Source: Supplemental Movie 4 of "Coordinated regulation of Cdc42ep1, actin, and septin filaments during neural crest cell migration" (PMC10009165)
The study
The authors use cranial neural crest cells of Xenopus laevis embryos to test what septin filaments and the Cdc42 effector protein Cdc42ep1 do in cell migration, using knockdown, a chemical inhibitor and live imaging.

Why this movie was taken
It is one of a set of cell-tracking movies comparing control and knockdown explants. The embryo received 10 ng of Septin7 morpholino, which blocks Septin7 translation. Neural crest tissue was dissected and cultured on fibronectin. Nuclei are labelled with H2b-EGFP (green). Cells were tracked with TrackMate in Fiji; the magenta circles and coloured lines appear to be its detected nuclei and tracks (the colour code is not explained). Single panel, spinning disc confocal, one frame every 5 min for 4 h; clock in minutes. Printed scale bar 50 µm.

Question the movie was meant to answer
How do the cells of this explant move over 4 h, in terms of speed, direction and straightness of path?

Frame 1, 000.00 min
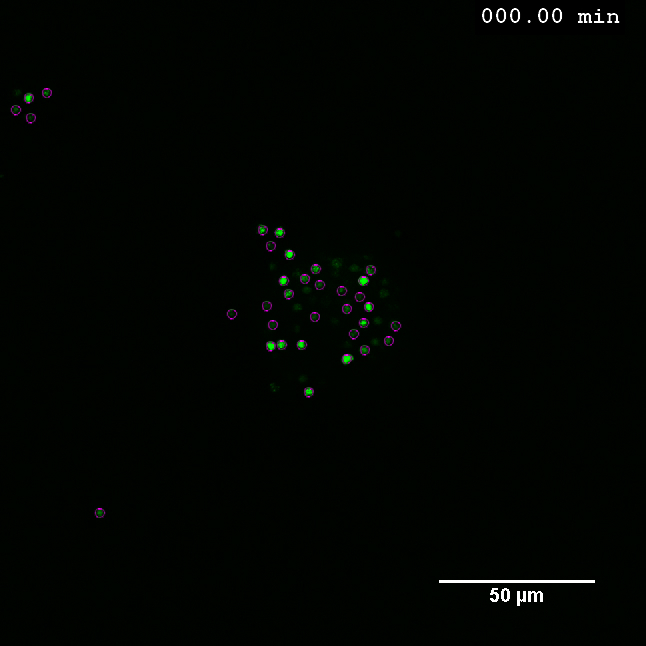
Cranial neural crest cells leave the edge of the neural plate and migrate as a cohesive yet fluid group to build much of the face. On fibronectin, integrins give them grip, Rac1- and Cdc42-driven actin pushes out protrusions, and actomyosin pulls the cell body and nucleus along. In control Xenopus explants, contact inhibition of locomotion turns protrusions away from neighbours, so cells spread outward and disperse, while mutual attraction limits scattering. Septins assemble into filaments that associate with actin and the membrane and connect to Cdc42 through effectors such as Cdc42ep1. If the condition is as matched, Septin7 is depleted here, and the test is whether cells still move fast, outward and straight.

At time zero the explant is still a compact, roughly round group of about 30 tracked nuclei, with a few at its rim already set apart. A group of five, one of them too dim to be tracked yet, and a lone cell lie well away, probably separated during dissection or plating. H2b-EGFP marks only chromatin, so protrusions and contacts are unseen. Its uneven brightness probably reflects unequal inheritance of injected mRNA and nuclear depth; some dim nuclei go untracked. By the printed bar nuclei are only about 3 µm wide, implausibly small, so absolute speeds need caution. No motion can be judged yet.

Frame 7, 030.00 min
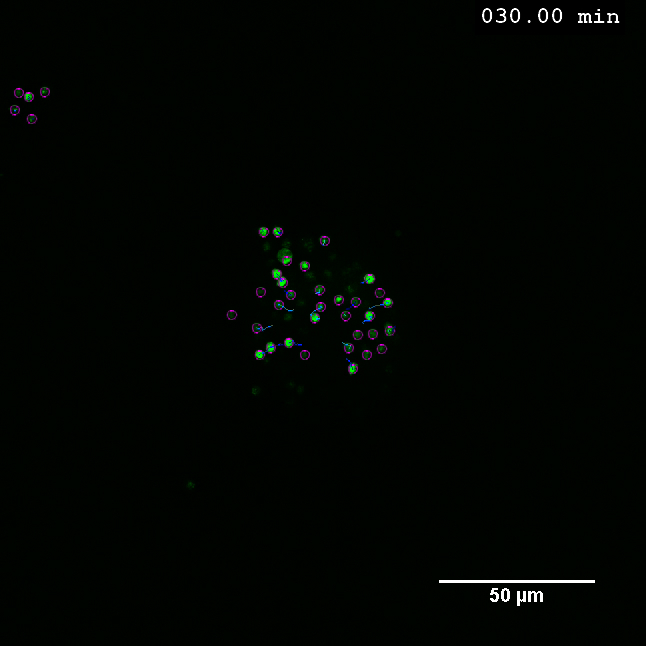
The explant is beginning to spread, slowly and mainly from its flanks: rim nuclei on opposite sides move away from each other by roughly one to two nuclear diameters in 30 min, while interior tracks are shorter or bend. Opposed outward motion fits contact inhibition, with free-edge cells pulling on fibronectin while crowded cells lack a clear exit, though contacts are unseen. The outline has hardly grown, and one rim pair, the nearby single nucleus and the detached group barely move. This could reflect weak polarity or traction after Septin7 loss, or simply early attachment; no control is shown.

The lone cell shifts abruptly within the first 5 min and then stops, so it probably drifted and settled rather than crawled.

From 10 min, H2b-EGFP also fills a larger, diffuse disc beside one bright upper nucleus. Mitotic nuclear envelope breakdown could release unbound histone this way, but no separating chromosomes appear; cell damage or an overlapping cell remains possible.

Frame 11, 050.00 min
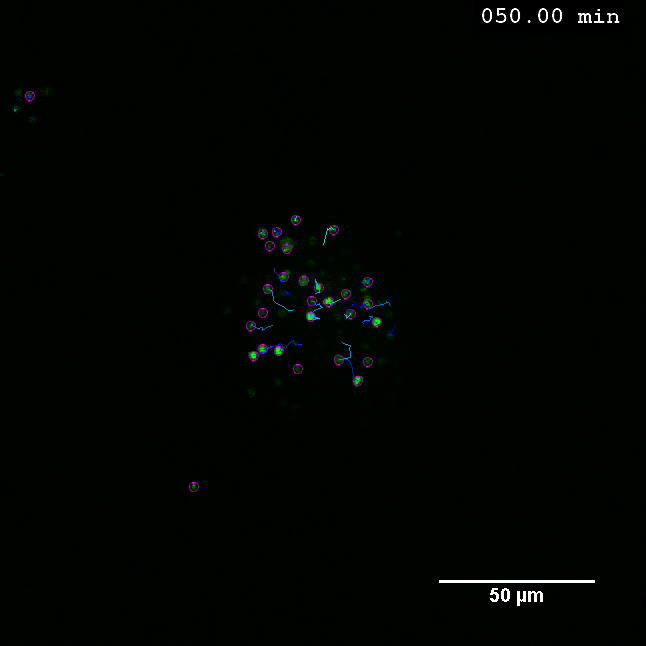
The explant is still spreading rather than dispersing: several rim cells keep advancing, but in spurts or with turns. The leading lower nucleus moves about one diameter outward by 40 min, then nearly stalls while the nucleus behind it turns sideways. Three cells at one flank creep outward in a file, the rearmost closing on the one ahead, as if following a path its neighbours have opened. Bright central nuclei move less and along bent tracks. Outer cells thus keep an outward bias, which fits contact inhibition; pauses could reflect unstable protrusions or uneven traction after Septin7 loss, but control cells may also pause.

Between 40 and 45 min, several nuclei dim or drop out of tracking at once, even in the stationary detached group. This is probably a focus shift, so it should not be read as cell loss.

The diffuse H2b-EGFP disc persists at 50 min without separating chromosomes, making mitosis less likely than damage or an overlapping cell.

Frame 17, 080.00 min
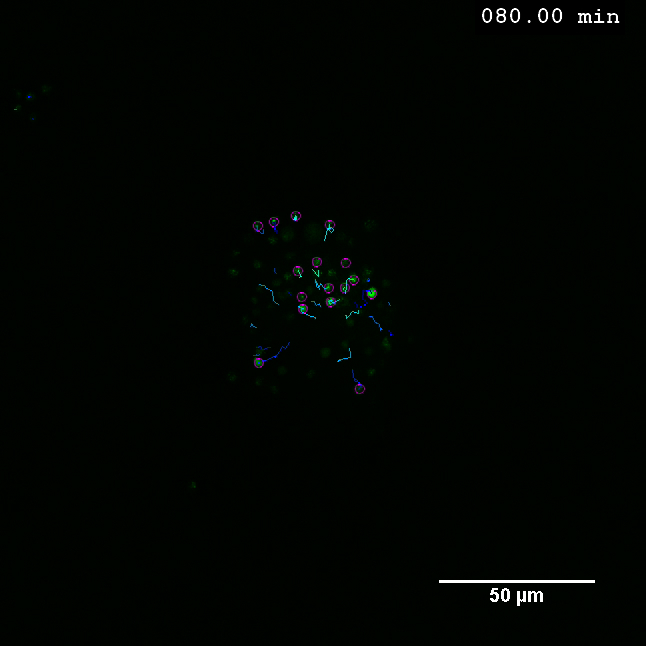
The explant keeps expanding slowly, and its upper rim now clearly joins in: two neighbouring nuclei that had hardly moved creep outward by about one nuclear diameter, and the nuclei beside them move less. The lower leader resumes a small outward advance. The lone cell and detached group stay put, so this is migration rather than stage drift. In the flank file, the rearmost cell travels more than two diameters and passes the cell ahead, showing that leadership is exchangeable. Deeper inside, one bright nucleus shifts toward the flank while its neighbour barely moves, probably hemmed in. Outward bias thus survives, but progress is modest; whether Septin7 loss weakens it needs the control.

Tracked nuclei fall by roughly half as H2b-EGFP dims, even in the stationary cells, so focus or bleaching probably shortens many tracks.

The diffuse H2b-EGFP disc dims with everything else from 55 min but stays in place to 80 min without resolving into daughter nuclei, and a second, larger disc comes into view beside it at 60 min. Two lasting, unchanging discs are hard to explain as mitoses and fit rounded, unspread or damaged cells better.

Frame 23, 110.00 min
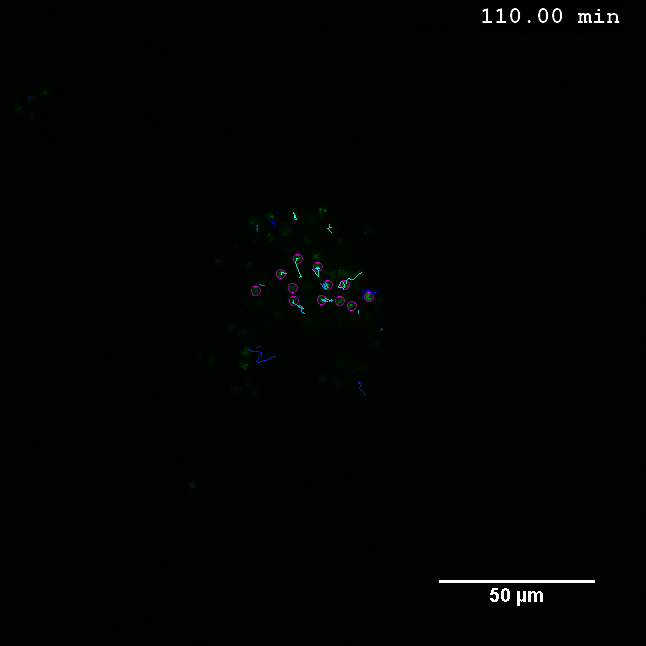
The explant is now spreading unevenly: one flank still advances, while the opposite one pulls back abruptly. Two neighbouring cells of the advancing flank file move outward together by one and a half to two nuclear diameters. The zigzag track here comes from the tracker swapping these nuclei, so it understates their straightness. They end side by side along the rim, so the rearmost cell has not kept its lead.

On the opposite flank, a bright nucleus edges outward until 95 min, then steps back about one diameter by 100 min. In the same 5 min most of its neighbours fade and the faint out-of-focus glow of that side draws in by about three diameters, while the advancing side keeps its edge. The distant lone cell and detached group do not shift, so this is neither stage drift nor a uniform focus change; the flank probably lost grip on fibronectin and retracted, although a local height change could add to it. Afterwards the bright nucleus holds, then begins to edge outward. Septin7 loss might make grip less secure, but nothing here tests that.

Deeper cells creep or stall. The lower leader advances until 95 min, then its H2b-EGFP signal fades below detection, leaving mainly interior cells tracked by 110 min, which biases speed and straightness.

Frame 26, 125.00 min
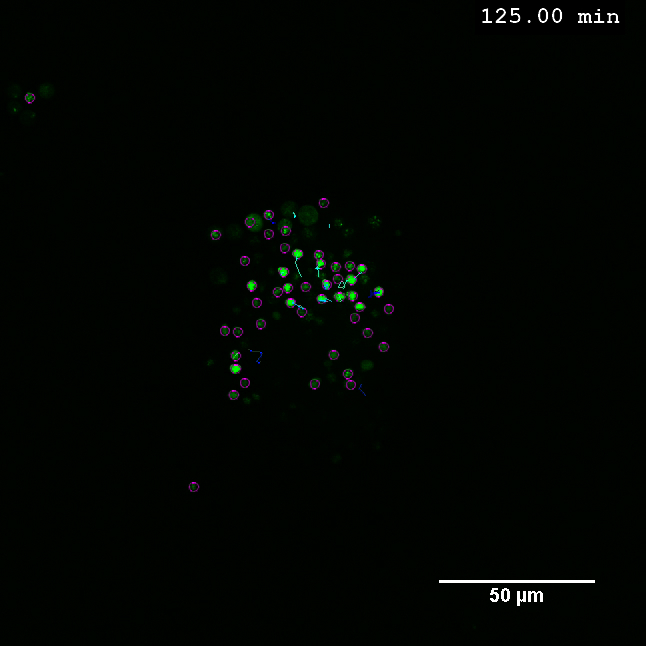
The explant is still spreading gradually at both flanks, and the flank that had pulled back is recovering. Its bright outer nucleus crawls outward by about one nuclear diameter and returns to where it stood at 95 min, so its grip on fibronectin was probably re-established; the retraction took 5 min or less, but recovery took about 25. Other nuclei and the edge of that flank still lie short of their earlier reach, so the recovery is incomplete. The opposite flank pair again moves about one diameter, side by side, while several central nuclei barely move. This is consistent with contact inhibition giving free-edge cells the clearest exit, and shows that outward bias persists even if Septin7 is depleted.

By 125 min H2b-EGFP brightens abruptly everywhere, even in the stationary detached cells, and tracked nuclei rise from about a dozen to over 40. Refocusing or a changed setting explains this better than new cells or synthesis, and makes bleaching an unlikely main cause of the earlier dimming.

The large, faint discs near the upper rim, where the first had been seen since 10 min, become much clearer, and similar ones show in the detached group; they may be rounded, unhealthy cells with H2b-EGFP outside chromatin, though yolk autofluorescence is possible.

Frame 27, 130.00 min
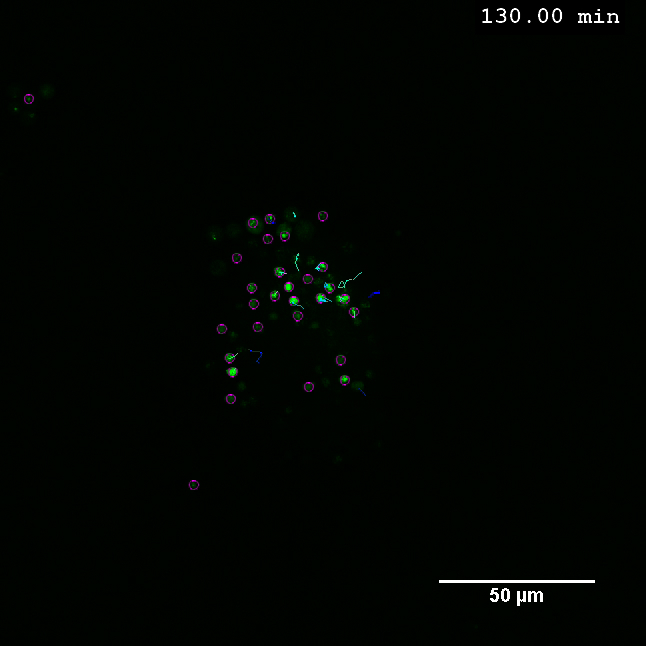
The explant shifts as a whole by about 0.4 nuclear diameter in 5 min, obliquely toward its lower edge and its leading flank, while the flank that had just recovered pulls back again. Upper-rim, central and lower nuclei all take part, so upper-rim cells are carried inward and lower cells outward. The lone cell and detached group hardly move, so this is not stage drift. The leading pair steps outward by about half a diameter, still side by side, but its neighbours move nearly as far, so most of this step is the common shift rather than fresh migration.

On the opposite flank, the bright outer nucleus and many neighbours drop below detection, and the faint glow of that side draws in by one and a half to two diameters, as at 100 min. Cells losing grip there would let tension in the rest of the explant carry it the other way; that is the likelier reading, because both signs fit it, though a focus or height change in a layered explant could mimic part of it.

H2b-EGFP also dims in the detached cells, so some focus loss is certainly present. Tracking falls to about 30 nuclei, biasing path measurements toward the leading flank.

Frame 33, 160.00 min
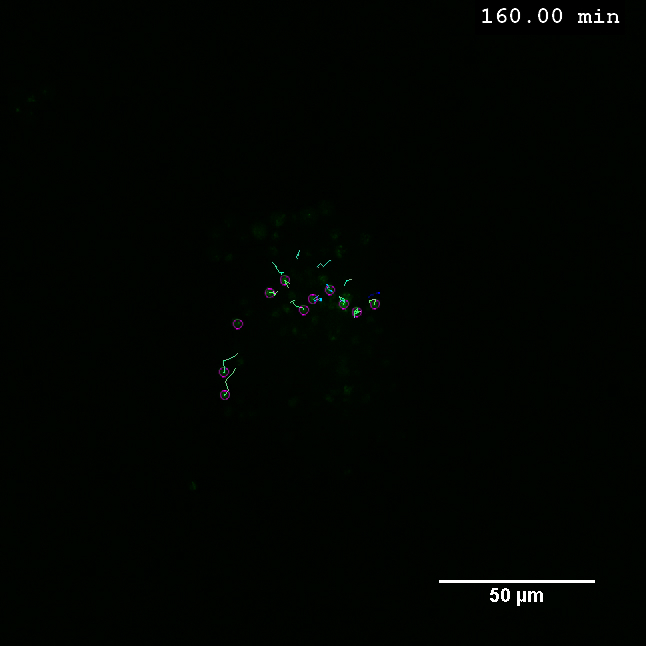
The explant keeps loosening at its edges, but leading cells change heading rather than run straight outward. The flank pair steps outward until about 140 min, then turns along the rim toward the lower edge. The front nucleus covers more than two diameters and its follower lags, catching up in a jump at 150 min; both then stall. Nearly half of that jump is shared: between 145 and 150 min nuclei across the explant shift about 0.4 diameter toward the lower edge and opposite flank, then largely shift back toward the leading flank by 155 min, while the detached cells stay still. A brief change of tension or height in the explant could do this. Within the pair, a new dominant protrusion could redirect cells without loss of motility, lowering path straightness more than speed. On the opposite flank, an outer nucleus redetected at 140 min edges outward by about half a diameter, consistent with renewed spreading after its pullback.

Upper-rim nuclei move back outward by nearly a diameter by 145 min, so the earlier whole-explant shift was transient there. Inside, one nucleus moves toward the upper rim while a neighbour moves the other way, showing fluid rearrangement.

H2b-EGFP dims in the detached cells too, so the fall to about 11 tracked nuclei is probably optical. Any Septin7 effect on turning needs the control.

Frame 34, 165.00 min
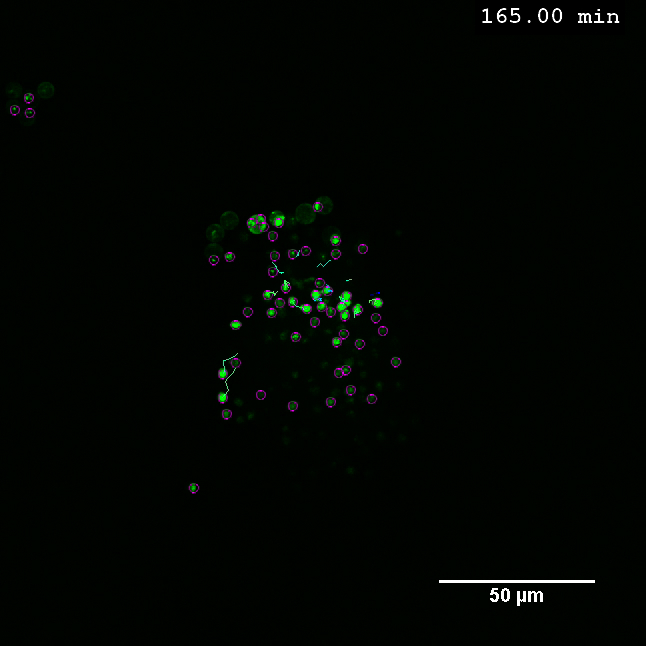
The explant has changed little in position over these 5 min, but its true extent shows again: well-spaced nuclei reach far beyond the bright central cluster, with still fainter, untracked ones nearer the lower edge. This fits gradual loosening into a fluid group. Flank nuclei step outward by at most a third of a diameter, but the detached group and lone cell shift about as far, so this is not convincing migration; the flank pair remains essentially stalled.

H2b-EGFP brightens even in the detached cells, and tracked nuclei rise from 11 to over 50, so the change is optical, not new cells.

Along the upper rim and in the detached group, the large discs show clearly again. In the detached group most discs hold one compact spot close to where a nucleus was seen at the start, as a whole rounded cell with its nucleus would look, so these cells have probably failed to spread. One rim disc contains several bright clumps, counted as separate nuclei. Fragmented chromatin in a dying cell is likely; multinucleation from failed cytokinesis, which follows Septin7 loss in mouse fibroblasts (PMC4133155), is possible.

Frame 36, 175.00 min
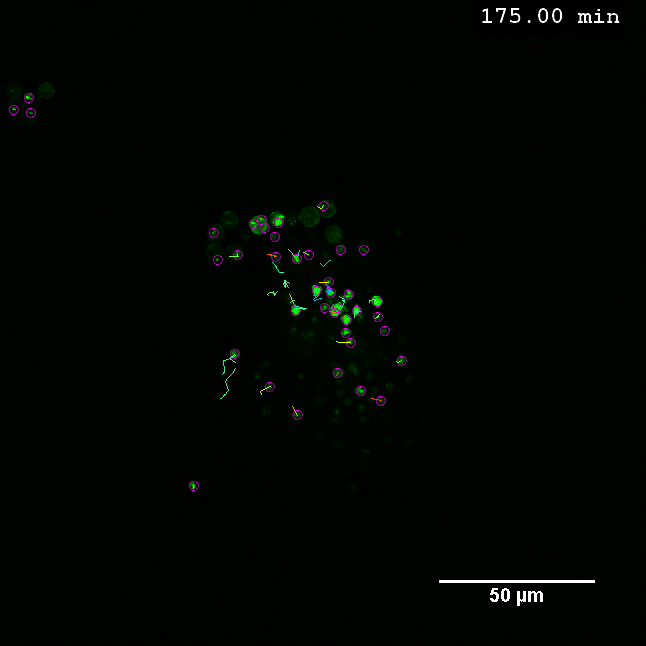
The explant's leading flank pulls back abruptly. The flank pair holds still until 170 min, then both bright nuclei vanish within 5 min along with most bright and dim neighbours behind them. The faint out-of-focus glow of this side draws in by about three and a half nuclear diameters at the same time, as the opposite flank's did at 100 min. H2b-EGFP stays steady in the lone cell and detached group, and the nucleus just above the pair stays visible almost in place, so a uniform focus shift does not suffice. The pair and its neighbours probably let go of fibronectin and retracted or lifted, while the cell beside them stayed attached; a local tilt could contribute.

The remaining cells recoil modestly. About two thirds of linked nuclei step toward the opposite flank and only about one in eight the other way; core nuclei move a third of a diameter, and some lower ones up to about one. That fits release of tension after grip failed on one side. Septin7 loss could weaken adhesion; this is a guess.

The multi-clump disc keeps its pattern. Another upper disc loses its bright spot, so that spot was probably an overlapping nucleus, and not every disc-plus-spot at the rim is one rounded cell.

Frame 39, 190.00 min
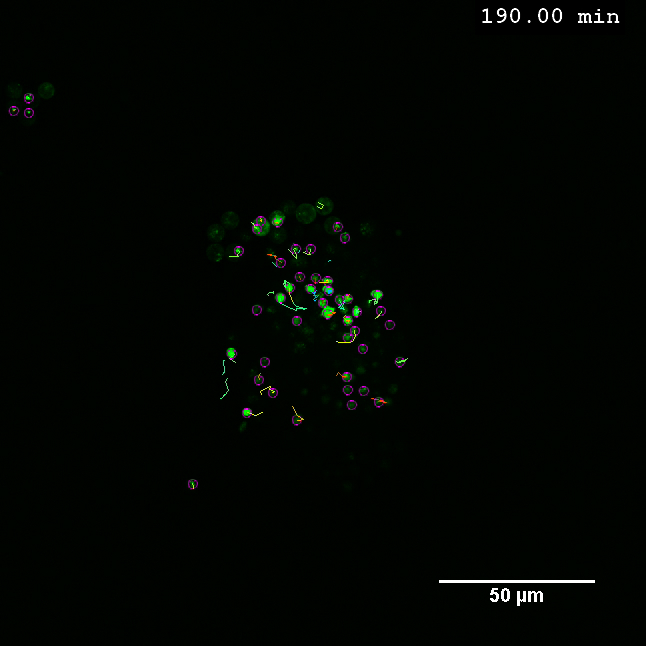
The explant's leading flank is spreading again from a pulled-back position. The bright pair does not return to its old place on the rim, although the nucleus next to that gap brightens almost in place and is now as bright as the pair had been, so a plane that had simply moved off this flank would not explain the loss. Instead a lower nucleus appears at 180 min about four nuclear diameters inward of the old rim, brightens, and creeps outward by more than one diameter by 190 min. This fits cells that retracted, rounded up and are spreading once more, though broken tracks mean they need not be the same cells, and a height change remains possible. Behind them, bright inner nuclei reappear, and one shifts about a diameter toward this flank. If this was retraction, the fast loss and slow recovery resemble the opposite flank's at 100 to 125 min.

Migration stays uneven. Two upper nuclei move outward by half to nearly one diameter, a neighbour moves inward, and several central nuclei hold still. The opposite rim's outermost nucleus advances until 185 min, then steps back. Motility thus persists without sustained directed paths, which could reflect crowding or Septin7 loss.

The upper discs stay put, fitting unspread cells.

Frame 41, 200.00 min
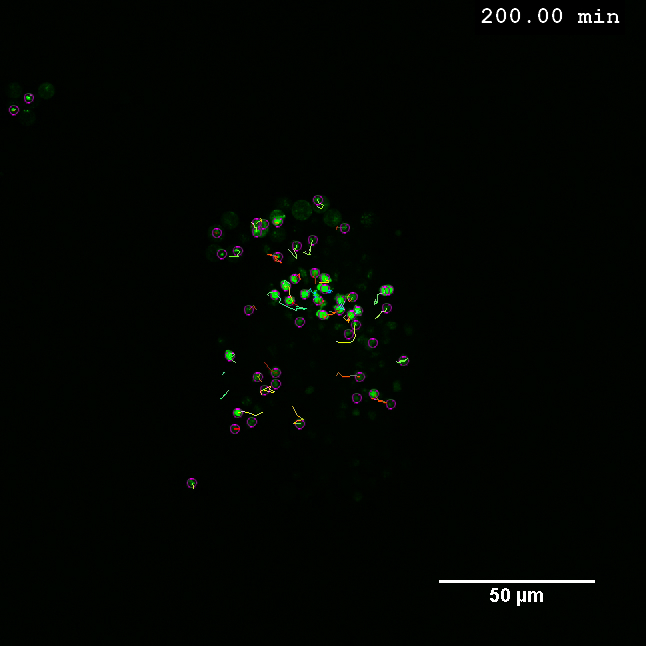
The explant is now spreading on both flanks at once, the clearest divergent motion for some time. On the trailing flank, several outer and lower nuclei move outward by about one nuclear diameter in 10 min; one inner nucleus does so steadily, while lower ones advance mainly after 195 min. The leading flank's lower bright nucleus and a fainter neighbour step the opposite way by nearly a diameter, although the bright nucleus above them stalls. The lone cell and detached group barely shift, so this is real displacement. Opposed outward motion again fits contact inhibition, and weakens the idea of lasting grip failure.

Paths remain locally disordered: behind the leading flank, one nucleus moves inward by more than a diameter, and central nuclei mostly shuffle. If Septin7 is depleted, cells evidently retain traction and bursts of outward movement.

Some upper discs drift slightly outward with nearby nuclei, so neighbours may carry these probably unspread cells. The trailing flank's bright nucleus looks doubled by 200 min; overlap or division cannot be distinguished yet.

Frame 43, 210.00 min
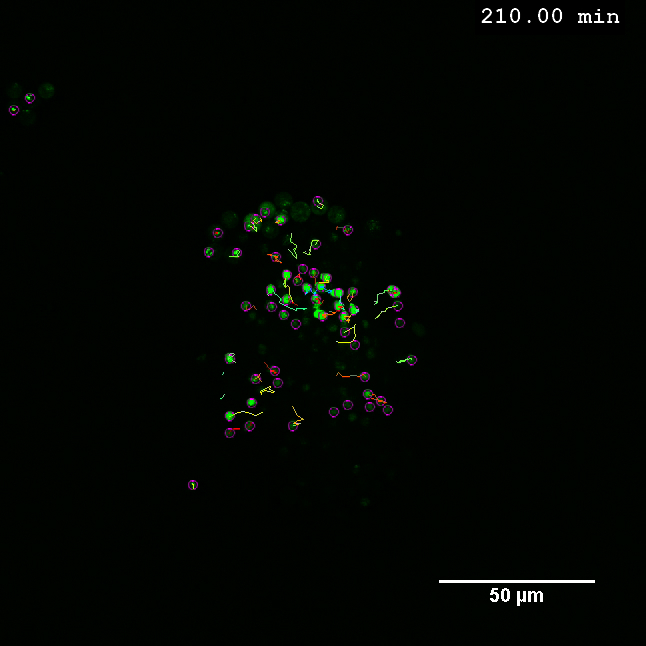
The explant keeps spreading on both flanks, so the outward push has now lasted about 20 min. On the trailing flank, the bright outer nucleus, the one just below it and the rim nucleus lower down each advance by roughly three quarters to just over one diameter. On the leading flank, the lower bright nucleus and its fainter neighbour step the opposite way by up to about one diameter, while the bright nucleus above them stays stalled. The detached cells barely shift, so this is migration, with outward bias and traction retained even if Septin7 is depleted. Central cells mostly shuffle, though one bright nucleus climbs about a diameter toward the upper rim.

The doubled nucleus travels as a unit without separating, making overlap likelier than division.

At the upper rim, a large disc parts from the bright nucleus it covered, supporting my view that some disc-plus-spot figures are overlapping cells. The multi-clump disc drifts outward but keeps its pattern.

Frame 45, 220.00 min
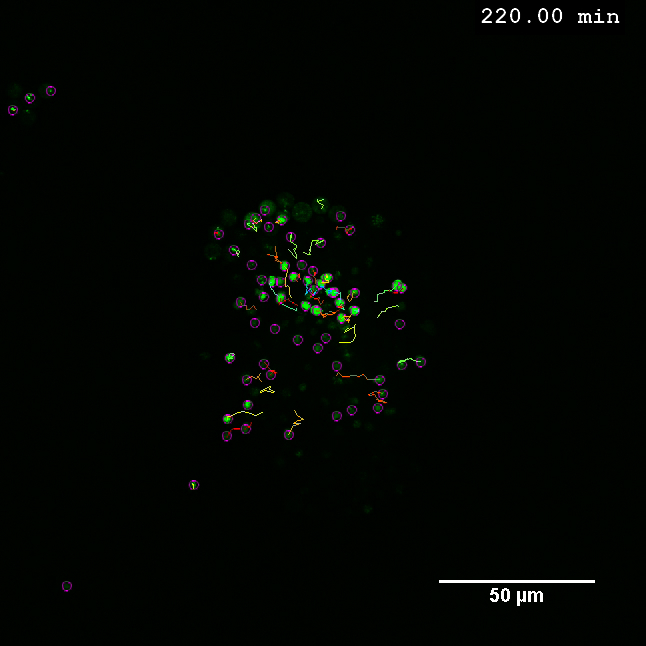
The explant is still spreading, but the push has become lopsided. On the trailing flank, its lower cells drive outward. The rim nucleus advances about one diameter, mostly by 215 min, with a second nucleus just behind it. An inner nucleus then shifts about one and a half diameters in one 5 min step, though a tracker swap is possible. On the leading flank, the lower bright nucleus and its fainter neighbour slow to less than half a diameter, while a cell farther in moves outward by about a diameter. Several bright central nuclei shift toward the upper rim or leading flank, so the core is not locked. The detached cells hardly move. Alternating spurts suggest cells keep renewing traction without sustaining it together; whether Septin7 loss causes this needs the control.

The doubled nucleus turns toward the upper rim, and its two lobes look clearer but still touch, so overlap and division both remain possible. The multi-clump disc is unchanged. A newly tracked faint spot far from the explant is probably debris or a false detection, not a dispersing cell.

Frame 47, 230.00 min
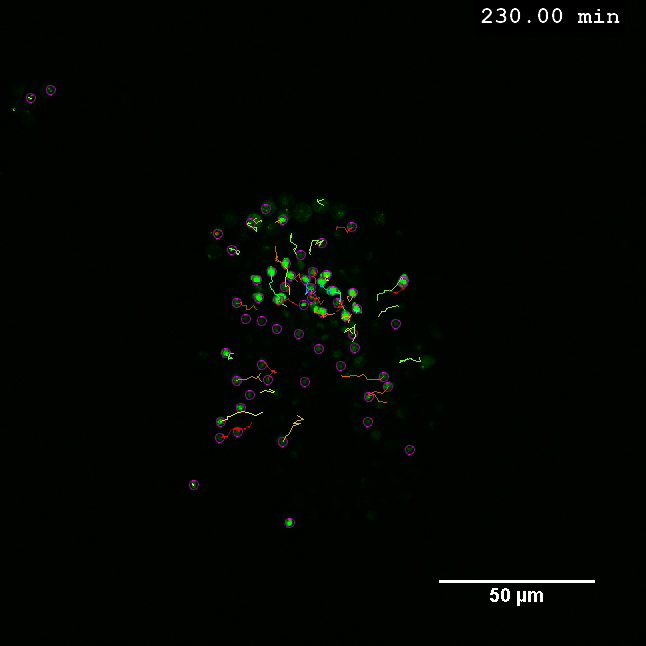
The explant's spreading is now led again by its leading flank, where cells that had slowed or stalled move outward together. The lower bright nucleus, its fainter neighbour and the cells just behind each advance by roughly three quarters to one diameter, and even the stalled upper nucleus shifts by about half. The detached cells stay put, so traction has been renewed; followers moving with leaders fits freed space or coupling between neighbours.

The trailing flank is mixed: one lower nucleus moves outward while another appears to jump inward, possibly a tracker swap. Its rim nucleus gives way to a larger diffuse disc; mitotic rounding, damage or overlap could explain this.

The doubled nucleus separates more clearly at 225 min, then looks single at 230 min, favouring two overlapping cells over division.

A bright object below the explant travels tens of micrometres per 5 min by the printed bar, too fast for crawling. It is probably a floating cell or debris, perhaps the spot I called a false detection at 220 min.

